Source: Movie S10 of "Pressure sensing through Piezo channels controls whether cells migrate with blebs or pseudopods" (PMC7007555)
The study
The authors use a "cell squasher", a plunger pressing on a thin agarose layer, to put a defined downward load on Dictyostelium amoebae crawling between glass and agarose, usually towards cyclic AMP. They ask how migrating cells detect mechanical force and whether it changes the projections they use: pseudopods (irregular, steadily expanding, F-actin always at the edge) or blebs (rounded, abrupt, at first without F-actin, leaving an F-actin scar behind).

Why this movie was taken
It appears to belong to a set (Movies S9–S12) testing mutants lacking candidate stretch-operated or calcium channels: a triple mutant (MscS, MclN, TrpP) and a double mutant (IplA, TrpP). Which strain is shown here is unsure. Green is probably a fluorescent F-actin reporter, as in most of the study, but this is not stated. Single panel; printed labels read "No load" at the start and "400 Pa load" at the end. Scale bar 20 µm. No clock is printed; the frame interval is not known.

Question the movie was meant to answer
What shape, movement and projections do these mutant cells show without load and under 400 Pa?

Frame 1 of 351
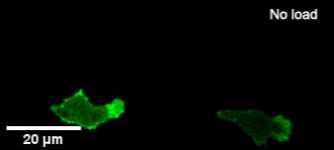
Two Dictyostelium amoebae crawl between glass and agarose, and each appears to be driving its front forward with actin polymerisation. In such cells, Arp2/3-branched F-actin pushes the membrane out as a pseudopod, while myosin II in the cortex squeezes the flanks and rear. If that contraction raises internal pressure enough, membrane can instead tear free of its cortex and balloon out as a bleb, which rebuilds F-actin beneath its membrane and leaves the old cortex behind as a scar. In other work, squeezing or stiffer surroundings shift these cells toward blebs. The experiment asks whether mutants lacking candidate stretch-operated or calcium channels still make that shift under 400 Pa.

Here, unloaded, the reporter, probably for F-actin, fills a broad lobe at the same-facing end of both cells, as expected of pseudopods, perhaps both aimed up a cyclic AMP gradient. Elsewhere it marks a thin, spotted cortex and small pointed corners, which could be retraction points or filopodia, around a dimmer cytoplasm. Neither cell shows a clear F-actin-free bulge or scar arc, so blebbing is not evident, though one frame cannot exclude an older bleb already refilled with actin. The dimmer cell probably expresses less reporter.

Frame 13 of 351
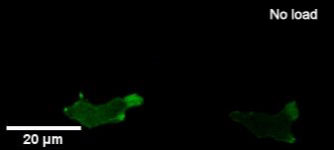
Both cells keep advancing by pseudopods, each building new fronts from parts of the old one. In the brighter cell, F-actin clears from the base of the original lobe as cytoplasm fills it, while polymerisation concentrates at one corner and drives out a new projection. The tip gains about 5 µm in steady steps, with reporter at its edge throughout; no empty bulge or scar appears, which argues against blebbing. A second small F-actin patch has just appeared on the flank behind it, perhaps a competing pseudopod.

The dimmer cell's broad front splits: F-actin fades from the middle and persists at two corners, one widening into the larger pseudopod. Such splitting is common in chemotaxing Dictyostelium, where fronts probably compete for shared activators.

Both rears follow by about 4 µm, probably through myosin II contraction. The brighter cell's upper corner stays put and thins to a dot as the body withdraws, favouring a retraction point over a filopodium. Both cells dim by the same fraction, about 40%, mostly over two frames, so the cause is probably illumination or focus and not F-actin loss.

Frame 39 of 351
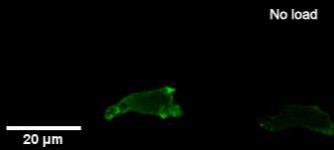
Without load, both cells keep steering by choosing between competing pseudopods. In the brighter cell, the flank patch seen earlier briefly builds into a bright stub, then loses its F-actin and rounds off into the body while the main front keeps advancing. That front then stalls and widens. In one frame the hollows on both sides of its small tip fill out to a straight, F-actin-poor edge, gaining about 3 µm², which is bleb-like although no clear scar stays behind. F-actin then gathers at two corners, and the lower one pushes out a new actin-filled lobe. The dimmer cell likewise withdraws its lower projection and extends the upper, now reaching the field edge. F-actin stays with the advancing tips, so pseudopods still dominate, with perhaps one brief bleb as the front widened.

The brighter cell's rear advances about 11 µm, keeping pace with its front. Its tail narrows to an F-actin-rimmed knob behind a neck, probably through myosin II contraction against lingering adhesion. The upper corner is gone, supporting a retraction point. The brighter cell's overall signal stays at its lowered level; only F-actin at the new front corners brightens, which marks local polymerisation.

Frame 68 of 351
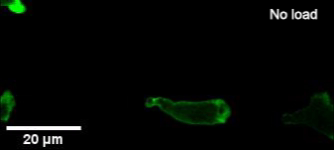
In the brighter cell, the lower pseudopod wins and becomes the new cell axis. F-actin fades from the losing upper corner, which rounds into a shoulder and merges into the body. The winning lobe extends about 8 µm, filled with F-actin at first; then its base clears as polymerisation concentrates at the tip. Advance then stalls while the front widens, and resumes behind a broad F-actin band. In the last two frames the hollow between the two front corners fills abruptly, gaining 3 to 4 µm² per frame, and ends as a small F-actin-poor space rimmed by reporter with the old edge inside it. That speed and place favour a small bleb over its scar, even without load; a closing macropinocytic cup remains possible. The main extension was a pseudopod.

Its rear advances steadily, about 11 µm, even during the stall, so retraction is not simply tied to front advance; myosin II probably drives it. The knobbed tail persists.

The dimmer cell grows a narrow F-actin-rich side projection that broadens into a lobe. Two more cells enter heading the same way, supporting a shared gradient; one is far brighter, probably from higher reporter expression.

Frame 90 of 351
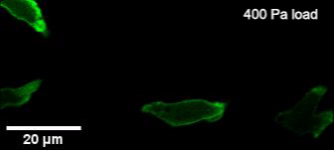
The cells crawl by pseudopods until the load. The 400 Pa label appears one frame before this one, with the cells still unchanged; this frame, the first in which they are disturbed, hints at blebbing in the middle cell. Before load, its F-actin-poor frontal space fills with F-actin as the front pushes out. The front gains about 4 µm, mostly early, then nearly stalls and flattens between two actin-rich corners. The rear keeps pace and the knob merges into a tapered tail. The incoming lower cell advances about 8 µm behind a broad F-actin lobe.

Under load, the middle cell's lower front carries a dim, rounded bulge with an actin line inside it, as expected of a bleb and its scar, though a folded pseudopod could look similar. The brightest cell has a faint tip beyond its F-actin, but this is pointed and less bleb-like. Other fronts remain actin-rich, so pseudopods persist.

The middle and right-hand cells jump backward together by about 5 µm, probably through sample displacement rather than retreat. The pause during loading is unknown, so response speed cannot be judged.

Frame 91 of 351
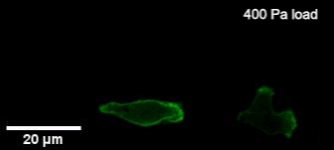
The load is probably still settling. The middle and right-hand cells shift backward by about 11 µm in one frame, the middle one keeping its length, so this is sample displacement rather than crawling. It also carries the two left-hand cells out of view, so their loss is not detachment or death.

Relative to that shift, the middle cell rebuilds its front. The dim lower bulge now has a stronger F-actin rim continuous with a broad actin-rich leading edge. This would fit a bleb regaining its cortex, but a folded pseudopod filling with actin remains possible. Its tail narrows into a distinct neck and knob, probably through myosin II contraction against lingering adhesion.

The right-hand cell's upper projection swings rearward by about 3 µm relative to its neighbour and rounds at its still actin-capped tip. Its lower front, now fully visible, is broad and F-actin-rimmed. No sudden actin-free bulge is clear, so pseudopods persist at this early stage of loading.

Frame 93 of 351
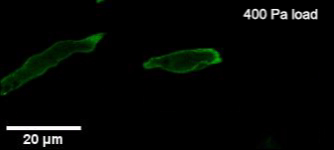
The middle cell probably blebs on its lower flank, just behind the leading edge. In one frame, a dim, thin-rimmed bulge fills the notch where the flank meets the front, while the brighter old cortical line stays in place inside it. That sequence fits membrane peeling off its cortex under myosin-driven pressure and leaving an F-actin scar. By the next frame the outer rim is clearer and the inner line persists, as expected if a new cortex is assembling. In other work, blebs favour such concave flanks [PMC5532237]. A folding ruffle remains possible, but abrupt appearance beside the earlier bulge strengthens the bleb reading. Meanwhile F-actin concentrates at the lower corner of the front, so pseudopod-type polymerisation continues alongside.

The cell is displaced about 17 µm in one frame, which is not crawling, and its outline may be distorted by that motion. An elongated cell with a pointed, F-actin-filled front comes into view behind it, perhaps one lost earlier but now only about 10 µm from its tail. The right-hand cell would still be in view had it kept its spacing, so cells are no longer displaced equally. One explanation is that the loaded agarose slips over the glass and drags some cells more than others.

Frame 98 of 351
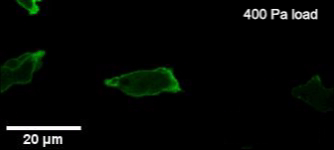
The mutant cells still bleb under load, and the left-hand cell gives the clearest case so far. Its pointed F-actin-filled front persists at first; then, within one frame, a dim, thin-rimmed bulge appears on the concave upper flank behind it, while the old cortical line stays in place inside. One frame later the rim is sharper and scalloped, as expected of membrane detached under pressure and rebuilding its cortex over a scar, perhaps as two adjoining blebs. A faint bulge also appears below the tip.

In the middle cell, the inner line at the lower-flank bulge fades over about two frames while the outer rim persists as the cortex. This supports the bleb reading, with the scar disassembling. Its front keeps a broad F-actin band, and F-actin gathers at the lower corner into a pointed projection, so pseudopod-type polymerisation continues alongside blebbing.

A dim right-hand cell and a bright upper one return to view, but spacing has changed: the right-hand cell now lies about 51 µm ahead of the middle cell's tail, against 37 µm at load onset. After one more jump and a two-frame pause, all cells drift backward together at about 2 µm per frame. This is still sample displacement, so net crawling remains hard to judge.

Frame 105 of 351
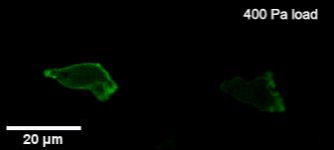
Blebs and actin polymerisation appear to be working together to turn the middle cell's front. F-actin first concentrates at its lower leading corner, which carries a thin, filopodium-like spike. The spike then disappears as the corner becomes a rounded, F-actin-rimmed lobe, with a dim bulge in the concave flank beside it. The old cortex persists inside as a line while the bulge enlarges and gains a rim, then partly fills with F-actin. This fits membrane detaching under myosin-driven pressure and rebuilding its cortex; a folding pseudopod remains possible, especially for the brighter lobe.

The left-hand cell's flank bulge enlarges over persistent inner lines before the cell leaves view, further supporting blebbing.

The right-hand cell's newly visible front has two actin-rich lobes, and the notch between them flattens into a nearly continuous F-actin edge without a clear scar, favouring pseudopods.

Shared backward displacement continues, about 16 µm for the middle cell and 19 µm for its neighbour. Most of that 3 µm difference opens in the final frame, too abruptly for crawling, so uneven slippage is more likely.

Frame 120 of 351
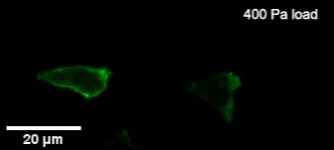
The middle cell finishes turning its earlier lower protrusion into cell body, then starts a new front at the upper corner. The inner actin line and the F-actin filling the lower lobe fade, leaving cytoplasm behind a thin continuous cortex, consistent with scar disassembly or with depolymerisation at a pseudopod's base. A brief loss of the sharp cortex in both cells is probably defocus. The front then stays nearly still until an angular upper projection appears, already F-actin-rich, and brightens as polymerisation builds. This favours a pseudopod, though a bleb that refilled quickly remains possible. The tail knob loses its bright F-actin.

The right-hand cell's almost continuous front separates into an F-actin-rich upper lobe and a narrowing lower arm, with a concave edge between them, probably competing pseudopods. So 400 Pa has not abolished actin-driven projection.

The right-hand and lower cells shift backward by about 11 µm or more, then stop, while the middle cell shifts only about 2 µm. This brings the right-hand cell back to about 39 µm from the middle cell's tail, close to its unloaded spacing. Such a reversible change in spacing fits agarose that slipped or sheared under the plunger and then relaxed, rather than cells crawling.

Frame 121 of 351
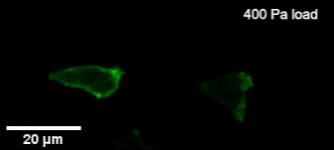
All three visible cells keep nearly the same shape. They move forward together by about 3 µm in one frame, against the direction of the earlier drift. Independent crawlers would not match so closely, and fronts and tails move equally, so this is again the sample or field shifting and tells us nothing about migration speed under load.

Relative to that shift, the middle cell's new upper projection stays filled with F-actin. Its edge looks slightly more pointed, with a faint tip just beyond the densest actin, but any gain is too small to count as an extension. The lack of sudden ballooning, and F-actin persisting in the projection, still favour a slowly building pseudopod, perhaps with small filopodium-like spikes. The small F-actin spot at its lower corner also persists, perhaps the remnant of the old front. The right-hand cell keeps both actin-rich arms, so neither has yet won. No new bleb or scar appears in this single interval.

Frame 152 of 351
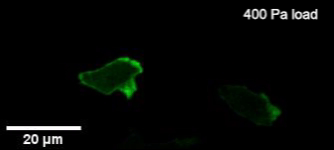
Both loaded cells are now crawling by pseudopods. The middle cell's upper projection broadens into a patchy collar of F-actin, probably ruffles, as the old lower-corner spot fades. Its front gains about 5 µm, then stalls as F-actin clears from inside and stays at two corners. Late on, a small F-actin patch on the lower flank grows into a pointed, F-actin-filled projection about 4 µm long, while the upper front rounds out behind an F-actin rim. This is renewed pseudopod competition. No clear empty bulge or scar appears, though a brief bleb could be missed.

Its rear advances about 8 µm, continuing during the stall, so the cell shortens; myosin II probably drives this. The lower cell's persistent F-actin spot hardly moves forward, so this is real crawling, not the earlier sample shift.

The right-hand cell settles its competition: the upper arm thins and disappears, while the F-actin-rich lower arm becomes the front and turns the cell. Thus 400 Pa does not force continuous blebbing in these mutants.

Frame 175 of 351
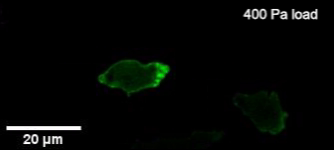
Under load, the middle cell settles its two-way competition by building a third front between the rivals. Within one frame the concave notch between them fills with a thin-rimmed space over the old front edge, a gain of about 2.4 µm², which is probably a bleb. In the next frames the rim fills with patches of F-actin, and a ruffled, actin-packed projection grows from there, so a bleb seems to have given the new pseudopod its starting place. Meanwhile the upper corner relaxes into a shoulder and the lower projection thins to a spike. The tip gains about 7 µm overall, with dense F-actin persisting at the front, so most of the advance is pseudopodial. Midway, a faint tip protrudes beyond the dense F-actin, followed by a rounded, actin-rimmed lobe that refills; a second small bleb is possible, but no clear scar establishes it.

The spike stays fixed while the body passes and shrinks into a nub, as expected of a lingering adhesion. Its fixed position also shows real crawling. The rear follows by about 5 µm, probably through myosin II contraction. A dark vacuole near the tail may be the contractile vacuole.

The right-hand cell's upper F-actin patch grows into a second lobe, and the front fills between it and the lower one. Its front broadens more than it advances.

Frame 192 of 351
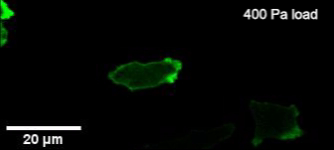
Under 400 Pa, both clearest cells keep crawling by pseudopods and keep re-dividing their fronts. The middle cell's F-actin first concentrates into a narrow, pointed tip that gains about 2 µm. The tip then stalls while polymerisation spreads sideways into a blunt band, and F-actin finally clears from its centre, leaving two dense patches that are probably the next competing pseudopods. Reporter stays at the advancing edge and no empty bulge or scar appears, so blebbing is not evident here.

The flank spike holds its place until the end, then shrinks to a corner as the body moves on, as expected of an adhesion finally letting go. The rear advances about 3 µm.

The right-hand cell briefly fills its front with F-actin, then splits it into two corners. A third actin-rich projection extends sideways and backward as the old rear withdraws about 5 µm. The concave edges between corners suggest cortical tension pulling against anchored points. Two cells crawl in from behind.

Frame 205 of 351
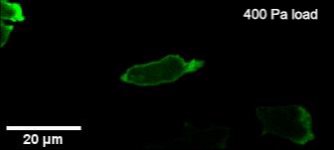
Under 400 Pa, the middle cell ends its two-way competition with neither patch winning outright. The lower F-actin patch fades while the upper one spreads into a ruffled collar. A new tip then emerges from the collar and grows into a narrow, F-actin-packed pseudopod about 5 µm long. Its tip moves only about 1 µm at first, then gains roughly 5 µm at a fairly steady pace. Reporter fills it throughout, with no abrupt empty bulge or scar, so polymerisation rather than blebbing drives it. As it grows, the collar thins to ordinary cortex, perhaps because the winner draws away shared actin or activators. The rear follows by about 3 µm, and F-actin collects at its pointed tail, probably with myosin II.

The right-hand cell abandons its sideways, backward projection, which loses F-actin and shrinks to a corner. Meanwhile its front grows two actin-filled lobes, and F-actin then fills the notch between them, making one broad front about 3 µm further on. The two cells behind also advance, so actin-driven crawling remains robust under load.

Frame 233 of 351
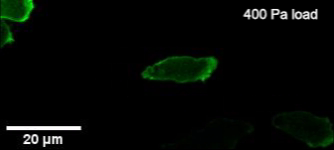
The middle cell combines pseudopods with probable blebs, so blebbing is not confined to the onset of load. Its narrow pseudopod first splits into two F-actin-rich lobes, leaving concave flanks and a notch between them. The tip stalls, then dim, thin-rimmed bulges fill both flanks while the old cortical lines remain inside. This fits membrane peeling off under myosin-driven pressure, with concave curvature perhaps favouring detachment. The upper line fades first and the lower persists longer before disappearing, as expected of disassembling scars; a folding ruffle is less likely. The notch also fills, perhaps partly by blebbing. F-actin then rebuilds into a band across the widened front and advance resumes, gaining about 4 µm overall. The rear moves steadily by about 6 µm even during the stall, so retraction shortens the cell.

The right-hand cell narrows its front into one lobe, then shifts F-actin to its lower side and turns that way. The dim cell below advances about 6 µm, so crawling remains robust.

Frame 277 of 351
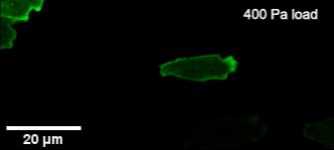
The middle cell keeps crawling under 400 Pa by repeatedly dismantling one actin front and building another. Its F-actin band first shrinks to a pointed upper corner while the lower front clears, and advance nearly stalls. Polymerisation then restarts below that corner and builds a cap that pushes the front forward, leaving the old corner as a shoulder. The cap next loses most of its F-actin, keeping only a small bright tip, and its concave sides flatten with only about 0.6 µm of advance. A brief bleb could have filled them, but no scar supports this. Finally, a ruffled, actin-packed pseudopod grows beside the shoulder. Such cycles fit an excitable actin network that fires, exhausts itself and recovers.

The rear advances steadily by about 5 µm, matching the front's total gain, probably through myosin II contraction. The ring-shaped vacuoles near the tail fade.

The right-hand cell's rear advances about 8 µm as it leaves view, and the brightest cell behind grows an F-actin-rich frontal lobe, so these mutants still migrate robustly.

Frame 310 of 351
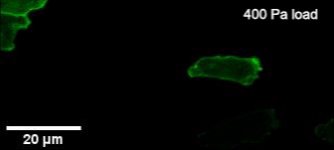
The middle cell runs another full pseudopod cycle under 400 Pa. Its ruffled F-actin patch spreads down the front into a cap, then narrows to an actin-packed tip, giving most of the roughly 6.5 µm advance. The tip then blunts and stalls as its F-actin clears and the concave sides beside it fill out. Blebs may contribute, but no scar is clear. Polymerisation finally resumes at the upper corner, with small spikes, while a rimmed lobe with an inner line forms below: a bleb over its scar, or a ruffle or macropinocytic cup.

The rear advances steadily by about 7 µm, again even through the stall. A thin tail thread, probably a retraction fibre, trails and then disappears, leaving a knob. The notch behind the old shoulder stays fixed as the body passes, so that stretch of cortex is probably held against the substrate.

Behind, the lower of the two touching cells grows an F-actin-rich arm of about 4 µm along its neighbour, so pseudopods remain dominant.

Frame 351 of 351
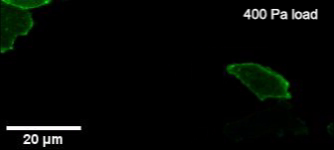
The middle cell turns its front about 45° toward its lower side, combining pseudopods with at least one probable bleb. F-actin leaves the upper corner and builds two small projections below. The notch and front edge then fill smoothly with a dim, thin-rimmed space over inner actin lines, fitting membrane detached from its cortex over scars, though folding ruffles could look similar. F-actin refills this zone, and an actin-packed pseudopod emerges midway. A rimmed pocket with another inner line appears beside it, perhaps a second bleb, before F-actin thins again to a rim and tip spot.

The abandoned lower corner stays fixed as the body passes, probably a lingering adhesion. The rear advances steadily by about 10 µm. A dark vacuole appears near the tail, then disappears, perhaps a contractile vacuole discharging.

Behind, the lower cell's arm loses its bright F-actin and broadens; the dim cell advances about 8 µm. These mutants therefore still migrate and probably bleb under load, though without strain identity or wild-type comparison the channels' role cannot be judged.

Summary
These Dictyostelium mutants move by polymerising actin at the front, while the rear withdraws, probably through myosin II contraction. If that pressure peels membrane off its cortex, a bleb forms and leaves an actin scar. The reporter, probably for F-actin, distinguishes these modes. Times are frame numbers.

Without load (1–88), cells crawl by splitting F-actin-rich pseudopods and abandoning the losers; two abrupt, F-actin-poor fillings of the front (35, 67–68) could be small blebs. The load label appears at 89 and cells are displaced from 90 to 121. They do not move as one: the right-hand cell's distance from the middle cell's tail goes from 37 to 51 µm and back to 39 µm, probably as agarose slips and relaxes, so speed is unreadable. Dim bulges over persistent actin lines, probably blebs, cluster at 92–105. The middle cell starts an actin-rich upper projection by 120, then crawls steadily, building and dismantling pseudopods, including a narrow actin-packed one at 205. Probable blebs recur at 155, 216–219, 320 and 339.

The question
The movie answers partly. Unloaded cells are irregular, with broad or split actin-rich fronts and tapered or knobbed tails, and move by pseudopods. Under 400 Pa, once displacement ends (122–351), they stay polarised and keep crawling, with pseudopods still dominant. The middle cell becomes stubbier (length to width 3.5 before, 2.6 after), its area in the imaged plane barely changes (about 122 and 127 µm²), and its advance per frame falls from about 0.37 to 0.20 µm, a real slowing only if the frame interval is constant. Blebs are not abolished, but after the cluster at loading they are about as rare as the bleb-like events without load, so no lasting switch to blebs is seen. In other movies of this set labelled 400 Pa, S9 and S11, rounded cells carry many blebs and travel under 0.2 body lengths in about 155 frames, against 1.5 here; S12 crawls on actin-rich fronts as here. The shift thus looks weak in this strain. Whether the mutation is the reason cannot be said: strain and frame interval are unknown, no matched wild type is shown, one cell supplies most of the evidence, and ruffles can mimic blebs. In other work, amoebae lacking the Piezo channel PzoA respond poorly to mechanical stimuli and migrate poorly in confinement [PMC9300675], so strain identity matters.

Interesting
1. The middle cell's rear keeps advancing while its front stalls, without load (51–59) and with it (140–152, 206–221, 293–303). Retraction may run independently of polymerisation, and could raise pressure for blebs. I am fairly sure of the pattern, unsure of the cause. Test: image myosin II with F-actin, and repeat in myosin II-null cells or with blebbistatin.

2. Probable blebs fill concave flanks and notches beside pseudopods (92–105, 155, 216–219, 320, 339), and at 155 F-actin then builds a new pseudopod there. In other work, blebs form from concave flanks beside pseudopods [PMC5532237], so each may create sites for the other. Moderately sure. Test: measure curvature before each bleb, with a membrane marker, in loaded wild-type and mutant cells.

3. The front repeatedly loses F-actin, stalls, then restarts nearby (233–310). This could be an excitable actin network recovering, or bursts set by gradient sensing. Sure of the cycling, unsure of the mechanism. Test: co-image active Ras or SCAR/WAVE with F-actin at a known frame rate, with and without a cyclic AMP gradient, and inhibit Arp2/3.

